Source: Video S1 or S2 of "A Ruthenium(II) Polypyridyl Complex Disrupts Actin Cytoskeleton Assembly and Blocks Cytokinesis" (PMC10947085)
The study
The authors test what a dinuclear ruthenium(II) complex, RuRuPhen, does to actin in cell-free assays and to the cytoskeleton, movement and division of cultured human cancer cells.

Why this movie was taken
It is most likely a control for films of cells given 100 µM RuRuPhen. It shows live A2780-CP70 (CP70) cells in one greyscale, transmitted-light-like view. Faint red speckle is also present; the paper does not say what this channel is, and no marker is described for the movie. The first frame has a black horizontal band with no greyscale image. The film covers 0–20 h in 121 frames, so about 10 min per frame if evenly spaced. No clock or scale bar is visible.

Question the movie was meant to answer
How do CP70 cells look, move and divide over 20 h without the compound, for comparison with treated cells?

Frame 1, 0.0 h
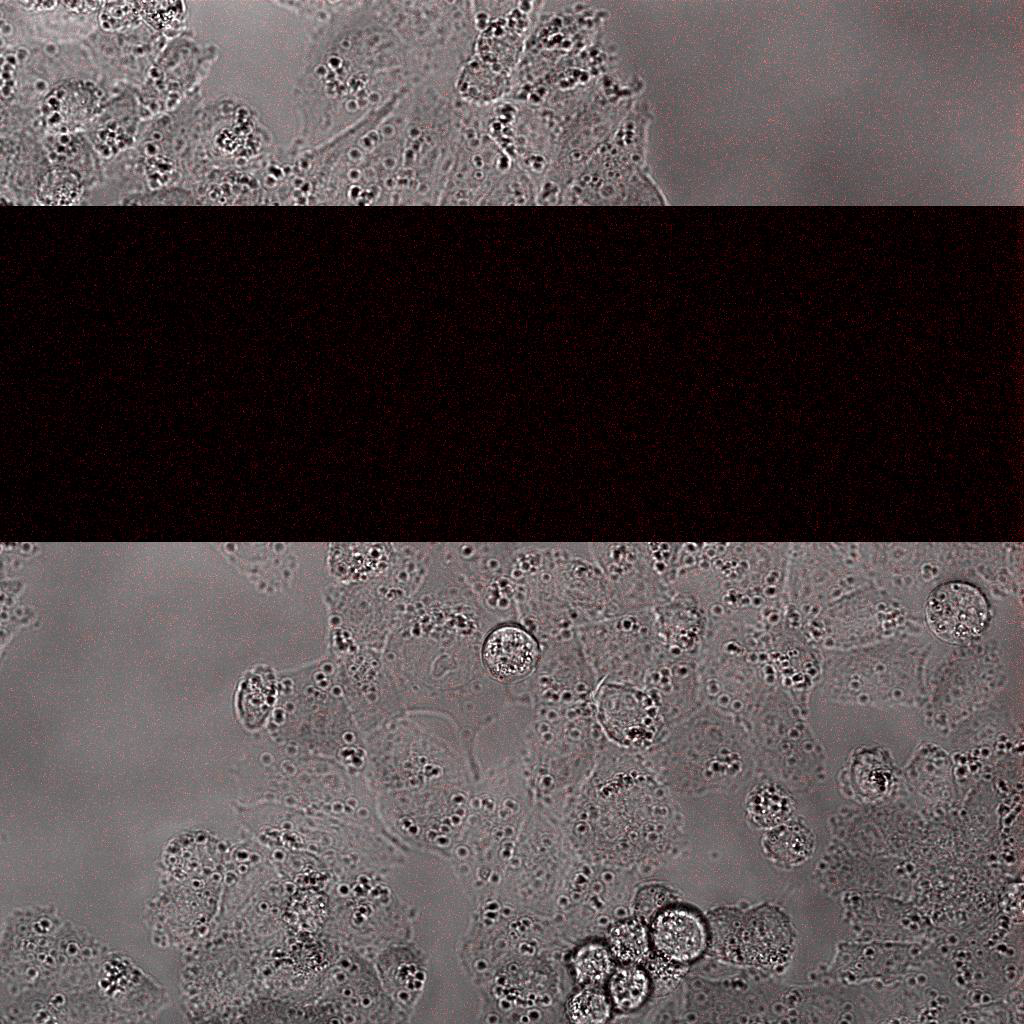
These are CP70 cells, a cisplatin-resistant line derived from A2780 human ovarian carcinoma, growing attached to a surface. In such cells, actin polymerising at the leading edge pushes out thin lamellae, while actomyosin pulls the body forward and tensions the cortex. To divide, a cell loosens its adhesions and rounds up as its cortex stiffens, then an actomyosin ring pinches it in two and the daughters respread. The study asks what RuRuPhen does to this machinery; this film, probably untreated, should supply the baseline for shape, movement and division.

At the start most cells are well spread and joined in islands, their flat margins bordering bare substrate into which they could migrate. Refractile granules, probably lipid droplets or endolysosomal vesicles, crowd near many cell centres and leave the thin margins clearer. A minority are round: isolated spheres lie among the spread cells, two small ones touch, and a tight cluster sits at the lower edge of an island. The isolated spheres could be mitotic and the pair new daughters, but loosely attached or dying cells look similar, and only later respreading or cleavage can separate these. Cells within the blank band were not recorded, and the sparse speckle follows no cell structure, so it reports nothing about actin.

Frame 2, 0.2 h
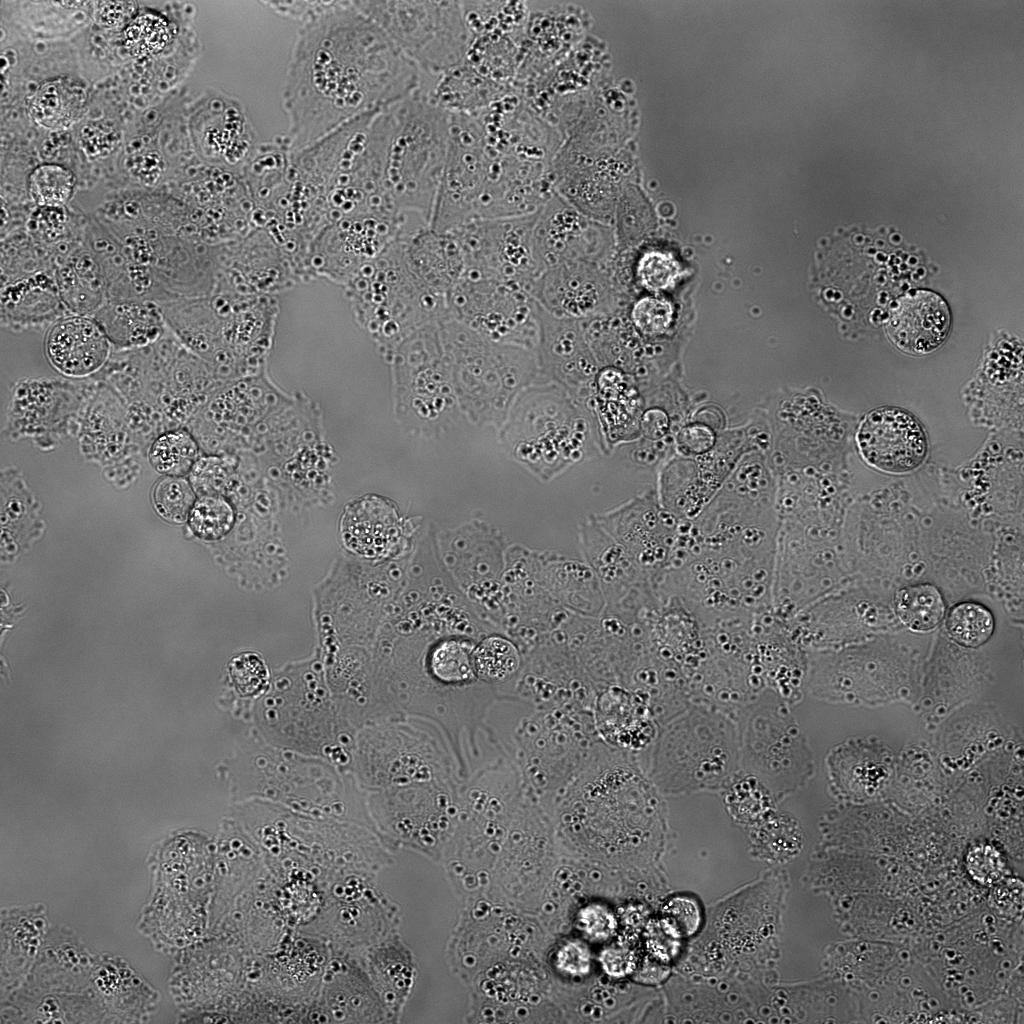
Cells that were round at the start have completed most of cytokinesis: each of two isolated spheres among the spread cells, one in the central island and one near its far edge, is now a touching pair of smaller round cells. Each pair's combined volume roughly matches its parent sphere, so these were mitotic cells rather than dying ones. In the tight cluster, the largest sphere also seems to be replaced by two smaller ones, although crowding makes that less certain. Anaphase and actomyosin ring closure thus fit within about ten minutes. A thin bridge may still join the daughters, but none is resolved.

The earlier touching pair looks slightly flatter and less regular, as expected of daughters whose cortex is relaxing while actin-driven protrusions rebuild adhesion. A compact cell beside the tight cluster also now extends a broad, thin sheet. The cluster itself stays round and refractile, so it may be poorly attached.

The formerly unrecorded band reveals more spread cells, large spheres and a group of four round cells, whose fates need later frames.

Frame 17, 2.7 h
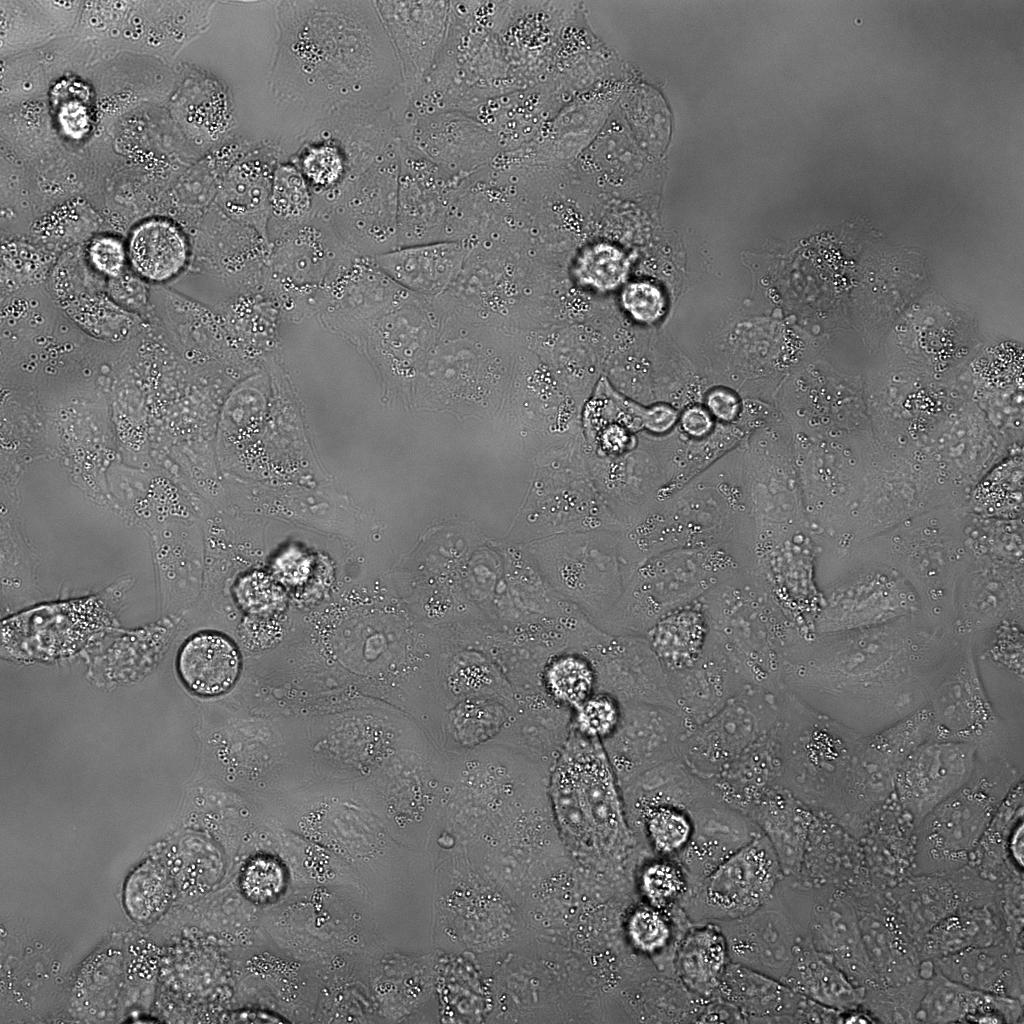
Mitosis now runs its full course in single cells. A granular cell in the central island rounded over more than an hour, trailing retraction fibres, and was a smooth sphere by 1.8 h. A line across its middle at 2.2 h is probably the metaphase plate, and by 2.3 h it was two daughters, which still touch. Probably its cortex stiffened as its adhesions were released, before an actomyosin ring divided it.

The central pair born by 0.2 h has respread unevenly: one daughter flattened by about 1 h, the other stayed round past 1.8 h, so adhesion recovery differs even between sisters. Both large spheres by the far gap also divided, by 0.5 and 0.8 h, and their daughters flattened quickly. Fresh large spheres suggest more mitoses.

The tight cluster loosened into a chain, and elongated cells now lie beside its three remaining spheres, so "poorly attached" may not fit every member. Two rough, bright cells near the upper island margin stay round throughout, much longer than those daughters, which suggests stalled spreading or damage. Granules look finer, probably from a focus shift.

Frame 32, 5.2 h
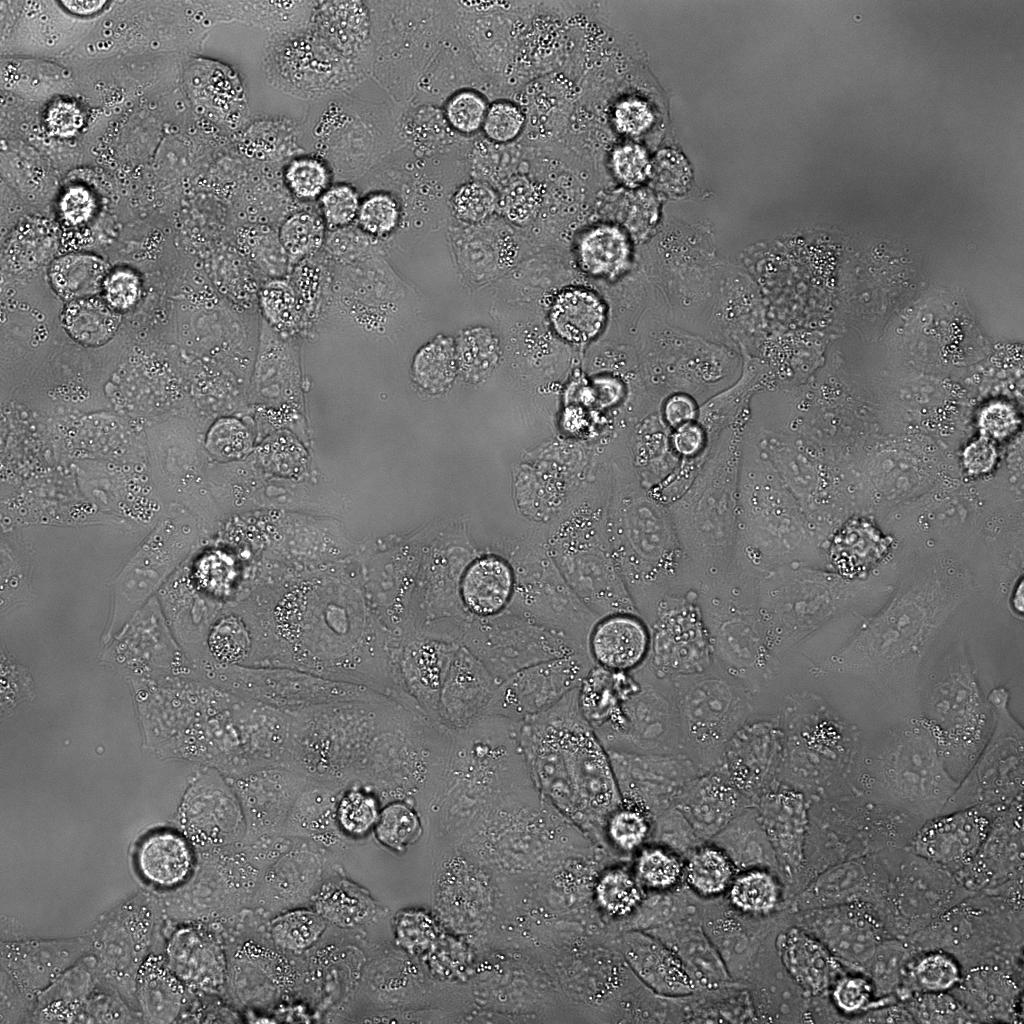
The culture divides heavily in this interval, and mitosis can be fast. At the upper rim of the central gap, a flat cell with a visible nucleus at 4.0 h is a smooth sphere by 4.3 h, two touching daughters by 4.7 h and a flattened, granular pair by 5.2 h. Cortical stiffening, ring closure and cortical relaxation thus fit into little over an hour. Two large spheres flanking the gap also divide and their daughters flatten, while another beside the lower chain stays round for at least 40 minutes before splitting. Two smooth spheres near the centre now look newly mitotic. So many divisions suggest partial synchrony, perhaps from seeding or a medium change.

Not every round cell recovers. A spread, angular cell right of the gap collapses by 3.0 h into a bright, lobed clump that persists, probably dying. The two small spheres beside it remain round, unlike normally respreading daughters. The gap stays open, so neighbouring cells have not migrated across it.

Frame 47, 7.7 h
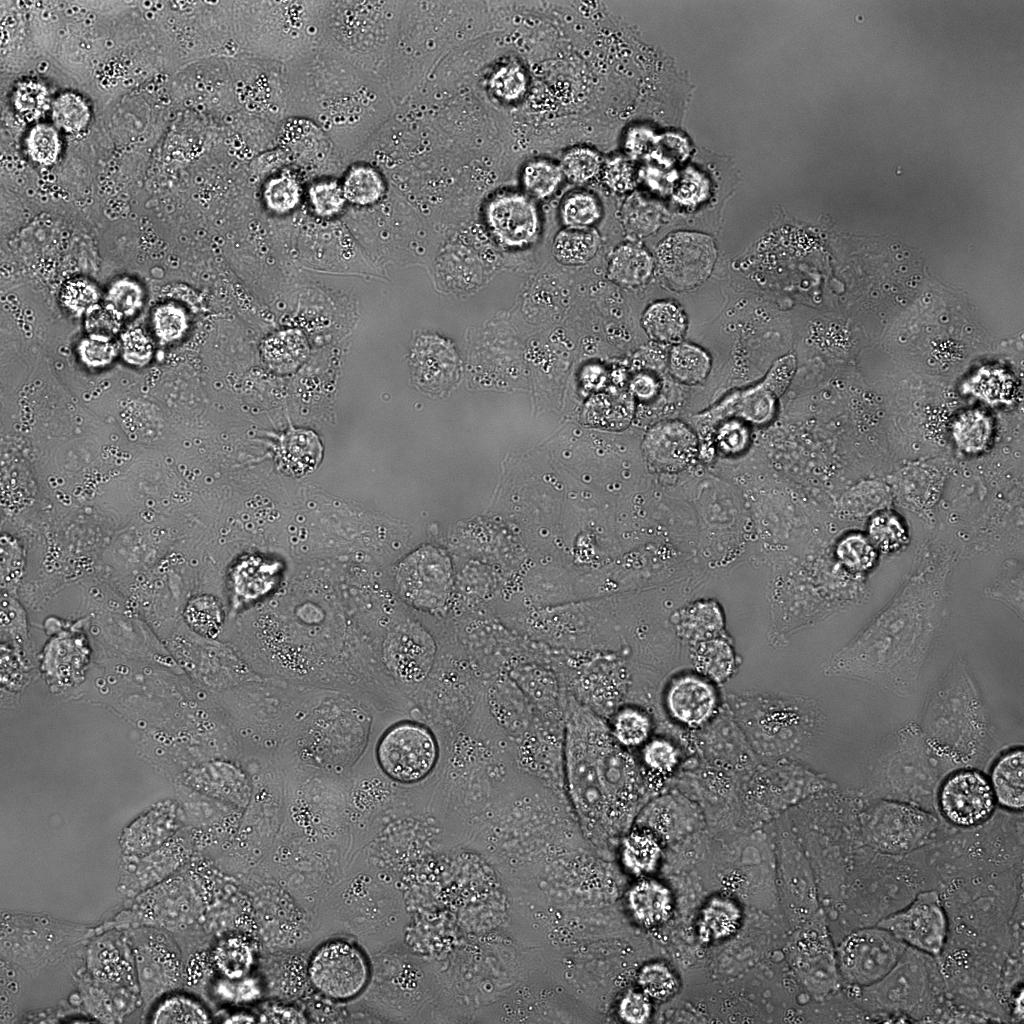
The culture keeps dividing, and most daughters spread again within about an hour. Both smooth spheres flagged near the centre are daughter pairs by 5.7 h, confirming they were mitotic. Along the right edge of the central gap, three cells divide in turn: spheres at 5.7, 6.3 and 7.3 h are pairs by 6.0, 6.8 and 7.7 h, and the first two pairs then largely flatten. Such staggered divisions weaken the idea of one brief synchronous burst.

Other cells stay round. Division builds the group at the left: two of its three members swell into large spheres and divide by 6.2 and 6.5 h, giving five small bright spheres with the original one. A flat neighbour rounds by 6.0 h and divides by 6.3 h, adding a sixth while its sister partly flattens. Most of these daughters do not respread, perhaps because they sit on neighbours. Another cluster builds at the upper right, where drifting together could also contribute.

The collapsed clump has separated into small bright bodies beside a granular cell, supporting death. The central gap persists but begins to narrow, and the bare area at the left margin roughly halves, so lamellae are advancing.

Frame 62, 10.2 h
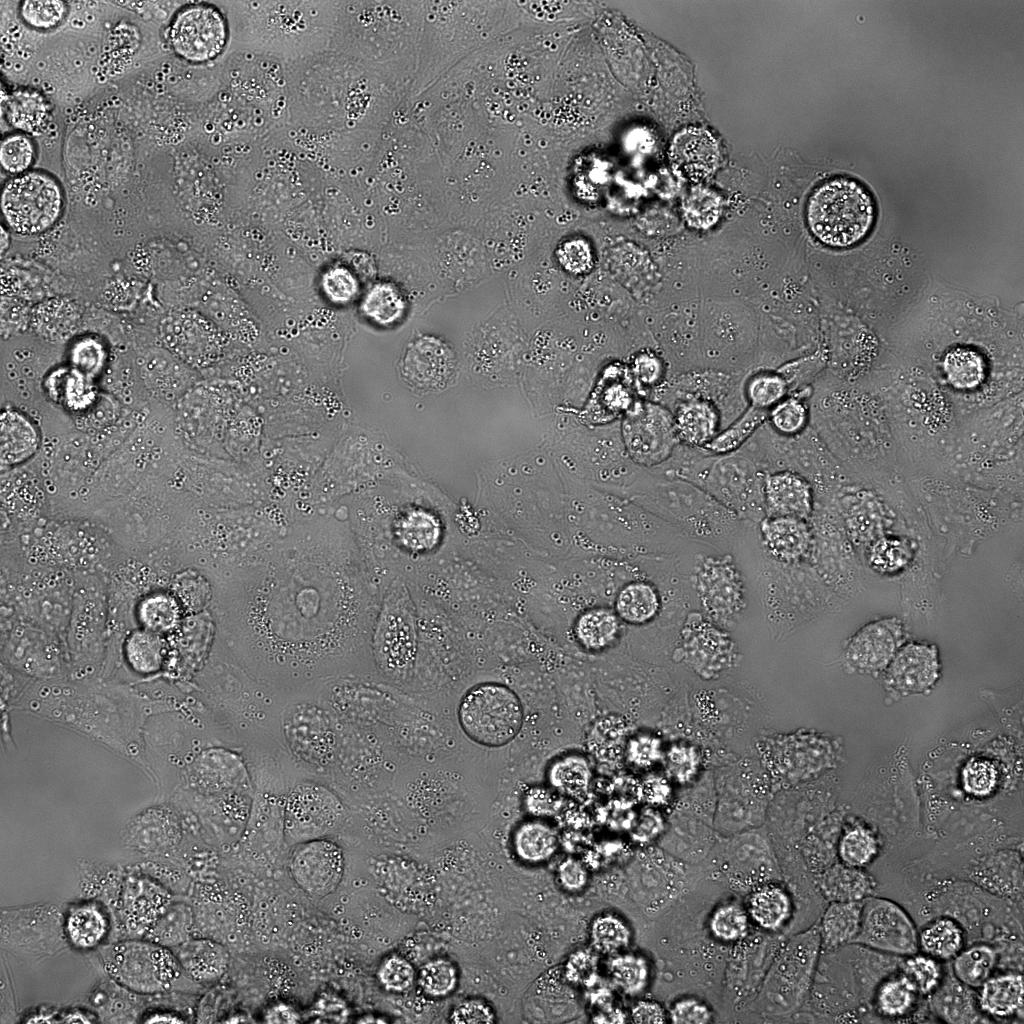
Two populations separate more clearly: attached cells keep dividing and respreading, while persistently round cells gather into clumps. The upper-right chain compacts into a pile, some of it above the focal plane, so these cells probably stick to one another or sit on neighbours more firmly than they hold the substrate.

The clearest abnormal mitosis is in a large elongated cell, apparently binucleate, which rounds between 8.2 and 8.3 h into a giant sphere. It is about 1.6 times as wide as ordinary mitotic spheres, so about four times their volume, as expected of a polyploid cell. It stays round until about 9.2 h, distorts, and shows at least three lobes at 9.7 h, probably from multipolar cleavage. A tight mass of smaller bodies stands there by 10.2 h, so the mass is partly its lobes and partly gathered neighbours.

Ordinary divisions continue. The smooth sphere left of the lower chain at 7.7 h is two daughters by 7.8 h, while a flat neighbour rounds beside them and divides by 8.2 h, leaving four cells that flatten. Right of centre, three spheres at 9.7 h or earlier become pairs. The central gap shrinks to less than half as lamellae advance.

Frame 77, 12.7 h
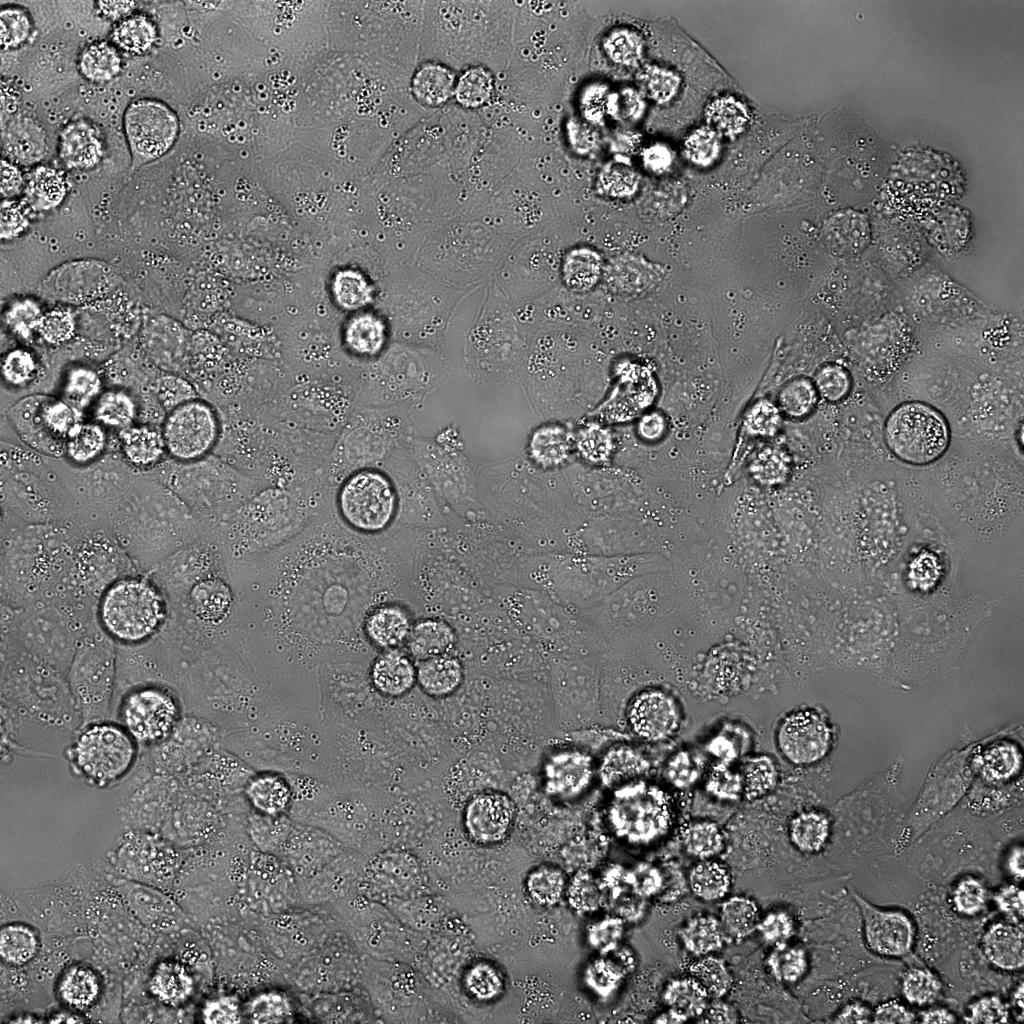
The giant cell's division fails. At 10.3 h two of its lobes are still joined by a broad neck, and by 10.5 h a single large sphere replaces many of the small bodies, so its furrows probably regressed, although violent blebbing would look similar. This explains why the tight lower mass shrinks. The new sphere is only about three-quarters as wide as the original, so some pieces may have separated. It stays round and uncleaved, and its surface roughens by 12.5 h. Round neighbours gather about it and join the group below.

Division otherwise adds cells faster than the substrate takes them back. A spindle-shaped cell in the central region, flat at 12.3 h, is a sphere by 12.7 h. Just below it, two neighbouring flat cells round at 11.8 and 12.0 h and divide by 12.3 and 12.5 h, leaving four equal cells; they may be sisters keeping step.

The large upper-right sphere elongates by 10.7 h, then its progeny flatten. Knobbly pairs bordering the right gap also spread thin by about 11.3 h, probably as cortical tension falls and adhesions re-form. Yet the round pair left of the central gap remains round throughout, showing failed or delayed readhesion. Lamellae nearly close the central gap.

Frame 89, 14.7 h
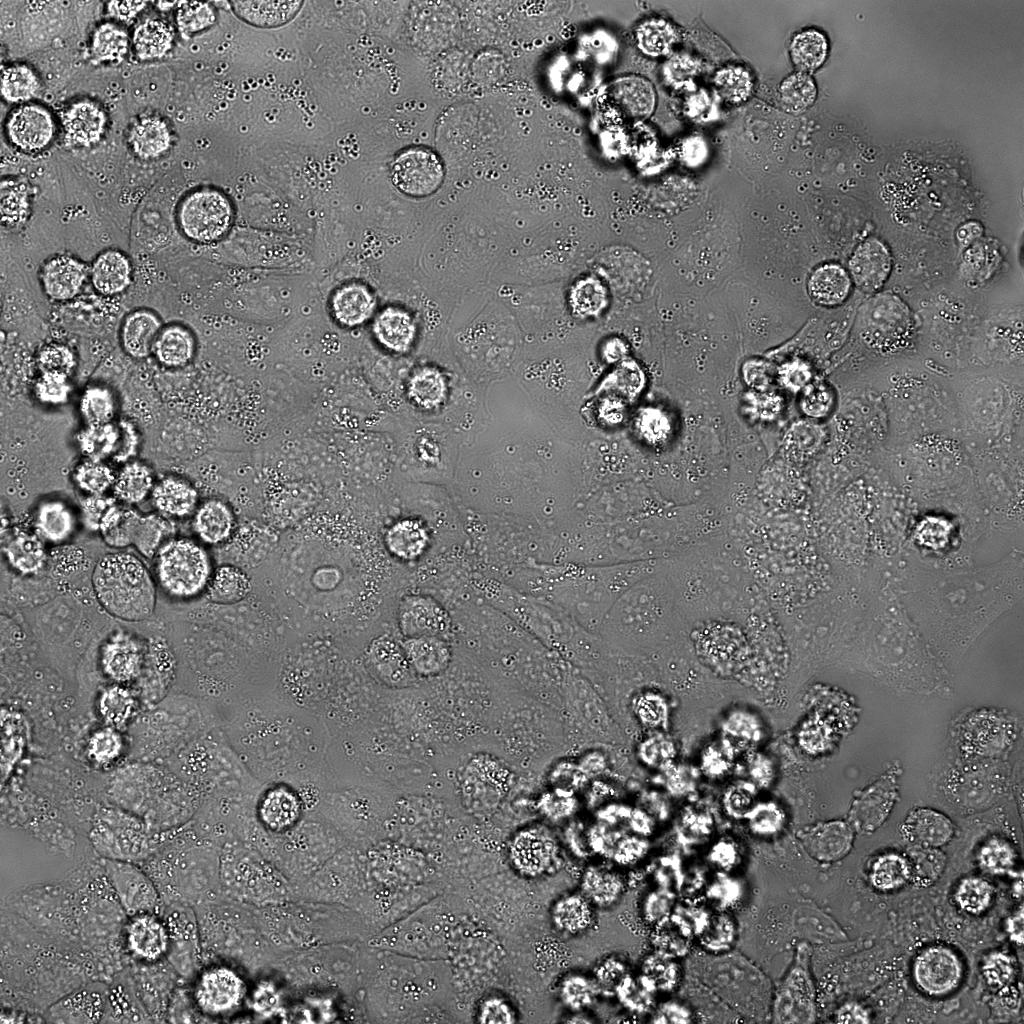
The cells keep cycling, but their daughters differ in readhesion. Below the right gap, a polygonal cell still flat at 14.0 h is two touching ovals by 14.3 h, and both are elongated and flattening by 14.7 h. Beside it, a spindle-shaped cell is a sphere at 13.7 h and divides by 14.0 h, and its daughters also begin to thin. Rounding to cleavage in 20-30 minutes is brisk but ordinary; in human RPE1 cells it takes about 30 minutes [PMC4946878]. Three of the central four cells now flatten too, as expected of viable daughters.

The pair born by 14.0 h beside the upper-right cluster has not yet spread despite open space nearby, so crowding alone may not explain slow spreading. That cluster opens into a ring, while left-hand spheres join into a chain, suggesting weak, remodelling contacts. One of them, large and round since 12.3 h beside the lower-left chain, has not divided although its neighbours have. The former giant cell loses its single outline by 13.7 h and becomes lobed; a second attempt at cleavage, blebbing, death or overlapping neighbours could explain this.

